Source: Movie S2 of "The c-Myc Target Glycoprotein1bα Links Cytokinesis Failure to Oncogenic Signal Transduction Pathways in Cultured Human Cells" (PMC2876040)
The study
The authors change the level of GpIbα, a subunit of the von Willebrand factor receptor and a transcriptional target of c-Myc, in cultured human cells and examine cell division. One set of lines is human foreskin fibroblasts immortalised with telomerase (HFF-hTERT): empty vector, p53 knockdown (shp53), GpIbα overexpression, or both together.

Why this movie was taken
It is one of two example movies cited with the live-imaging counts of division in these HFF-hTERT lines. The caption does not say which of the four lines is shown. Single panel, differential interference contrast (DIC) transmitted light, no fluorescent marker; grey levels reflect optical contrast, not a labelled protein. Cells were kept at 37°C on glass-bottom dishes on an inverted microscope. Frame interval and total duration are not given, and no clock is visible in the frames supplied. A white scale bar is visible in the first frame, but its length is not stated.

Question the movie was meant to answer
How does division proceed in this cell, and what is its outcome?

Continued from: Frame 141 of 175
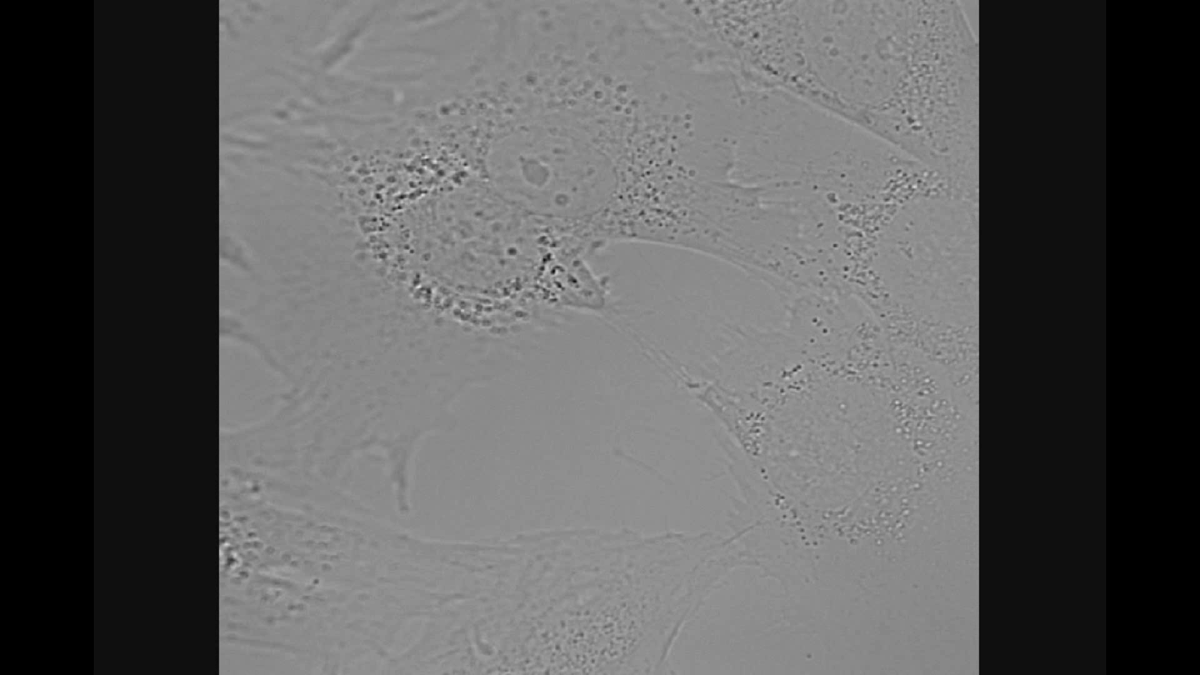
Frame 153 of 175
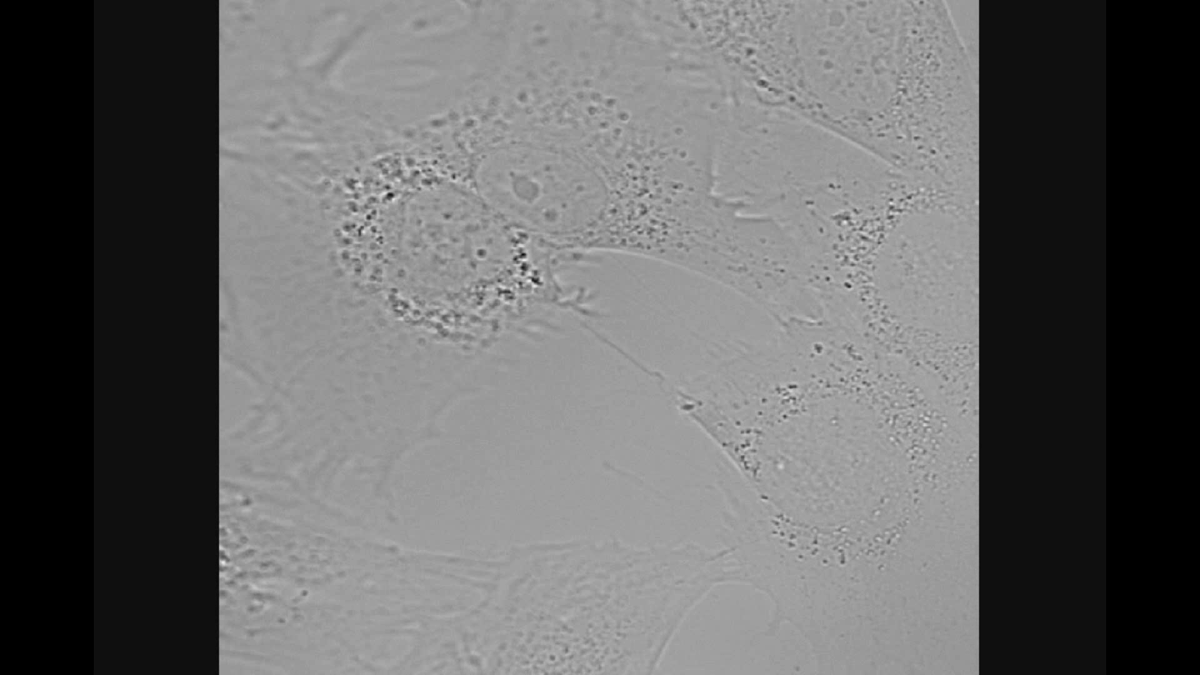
The daughters stay apart, with little further movement of their centres, and one fine strand still spans most of the space between them, so abscission remains unproven. One time step after the paired threads, a single strand runs from the first daughter's stub toward its sister's tail. It is straight over most of its length, which implies tension, but it ends in a small kink just short of the tail, so its far end may be slack, detached or out of focus. It could be a retraction fibre or a thin intercellular bridge. The dark knob at the tip of the tail could be a midbody, but a dark spot already marked that tip in the previous image, and an ordinary granule left in the tail would look the same.

The first daughter's body has withdrawn farther from the gap and its blunt stub has shrunk to a small frilled end, probably by actomyosin retraction. The folds in the thin sheet beyond it have faded, consistent with flattening.

The second daughter shows one large, oval, granule-rimmed nuclear region, consistent with interphase; better focus may help. The nucleus with prominent nucleoli beside the first daughter's belongs to the overlapped upper fibroblast, so the pair should not be counted as a binucleate cell.

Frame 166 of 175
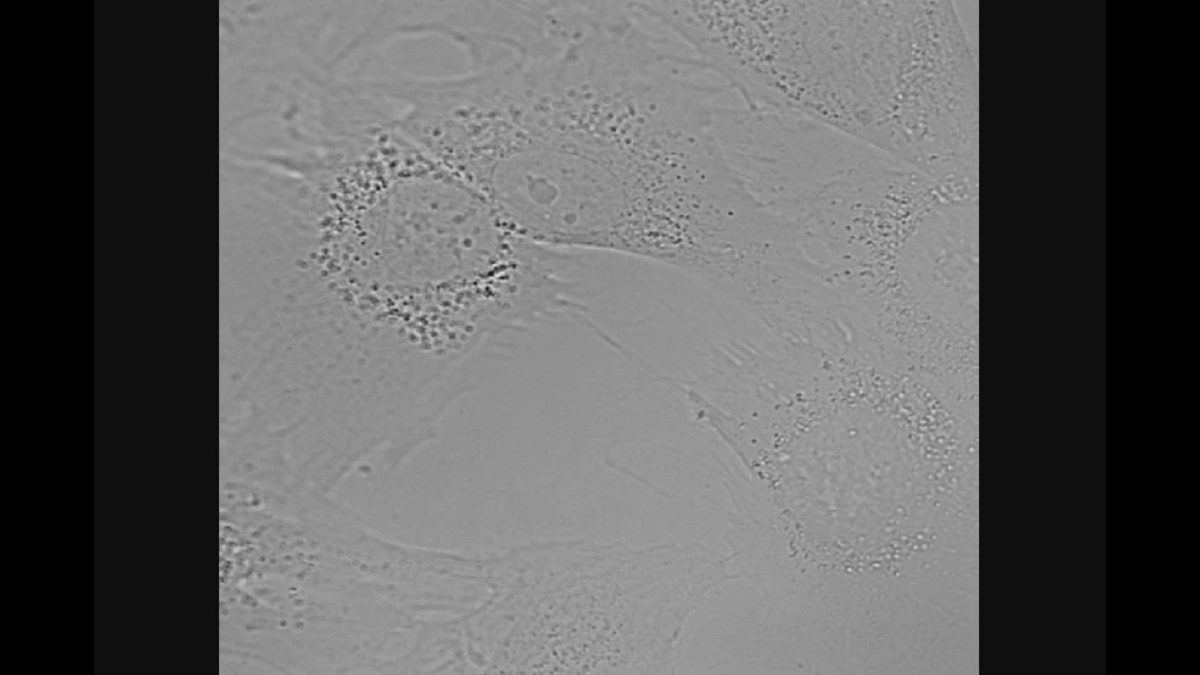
The daughters continue into interphase as separately organised cells, now about 6.4 scale-bar lengths between centres against 5.7 at frame 153, but abscission still can't be confirmed. The strand between them is darkest near the first daughter and fades to a faint trace toward its sister's tail. It may have thinned, partly detached or left focus. The first daughter's frilled stub has been replaced by a row of short fibres along its retreating edge. The knob now lies beside its sister's tail, slightly back from the tip where the trace arrives, so it is less likely to be a midbody on that strand.

The first daughter's granules now encircle one distinct, round nuclear region with several dark spots, probably nucleoli, which fits early G1. A sharp line still separates it from the overlapped upper fibroblast, whose nucleus is slightly farther away, strengthening the case that these are two cells. Its fellow daughter also keeps a single nuclear region, though its granules look paler, probably from focus.

The folds on the upper fibroblast's sheet have faded and its lower edge has straightened near the first daughter, suggesting remodelling under tension. Beneath the second daughter, the curved margin of the gap has faded, perhaps because a lamella has spread across it.

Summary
A rounded mitotic fibroblast divided into two daughters that respread and moved apart. Times are given as frame numbers: the interval is unknown, and the 175 frames hold only 15 distinct images, each shown for 11 or 12 frames. Changes that look abrupt are single time steps.

At frame 1 the cell was round, tethered by retraction fibres, with its granules in a broad band. By frame 13 the band's centre had cleared, probably around the spindle. It had furrowed into two lobes by frame 25, and by frame 36 the daughters were respreading. In other cells, a RhoA-driven actomyosin ring makes the furrow, and falling Cdk1 activity then allows adhesions and nuclei to reform.

At frame 60 the daughters resembled one sheet with two granule-rimmed domains and a seam. Their centres then moved from about 1.5 to 6.4 scale-bar lengths apart by the end. They were joined by a neck, which a cell edge still crossed at frame 106. The neck narrowed (frames 118 and 130) and was lost by frame 141, in the largest single step of separation, probably under traction from both daughters. Fine threads, then one strand, remained, faint by frame 165. Each daughter then had one nuclear region, consistent with interphase.

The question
The movie answers this partly. The cell furrowed once, and the outcome is most likely two mononucleate daughters. Frames 141 to 166 show this best: the neck is gone, open space separates the bodies, and each has one nuclear region. In the same paper's movie of cytokinesis failure, the two lobes merge back into one tall rounded body, which then spreads as a single cell. That never happens here.

Final abscission is not shown, because the last strand could be a retraction fibre or an uncut bridge. Chromosome alignment and segregation were never resolved. With the line unidentified and one cell shown, the movie can't say what GpIbα or p53 loss does to division.

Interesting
1. The granule band, present from frame 1, lay across the later division axis, and the lobes separated toward its clear flanks. Its cleared centre at frame 13 may mark the spindle, which excludes endomembranes in human cells (PMC10336565), although focus could contribute. The band may therefore reveal the spindle axis before anaphase. Confidence is moderate to low. Imaging labelled tubulin, chromosomes and lysosomes together, with and without brief nocodazole treatment, would test it.

2. The daughters looked nearly fused at frame 60 yet later separated. The seam and the edge at frame 106 favour tight overlap, but an incompletely closed link is possible. I am confident that this appearance is a poor endpoint for scoring failure; human fibroblasts with two close nuclei are known to be ambiguous in this way (PMC5823655). A membrane marker, plus photobleaching or photoactivation of cytoplasmic GFP in one daughter, would settle it.

3. A neck and then a fine strand linked the daughters after nuclear regions had reappeared. This could mean late abscission, with traction stretching or rupturing the link as in human fibroblasts whose midbody had been lost (PMC5823655), or merely overlapping tails and a retraction fibre. Confidence in a true bridge is low, and the dark knob on the tail lay off the strand by frame 165. Labelled tubulin, Cep55 and CHMP4B would identify a midbody and its cutting. Laser-cutting the strand would test tension, and lowering traction would test whether pulling affects abscission timing.

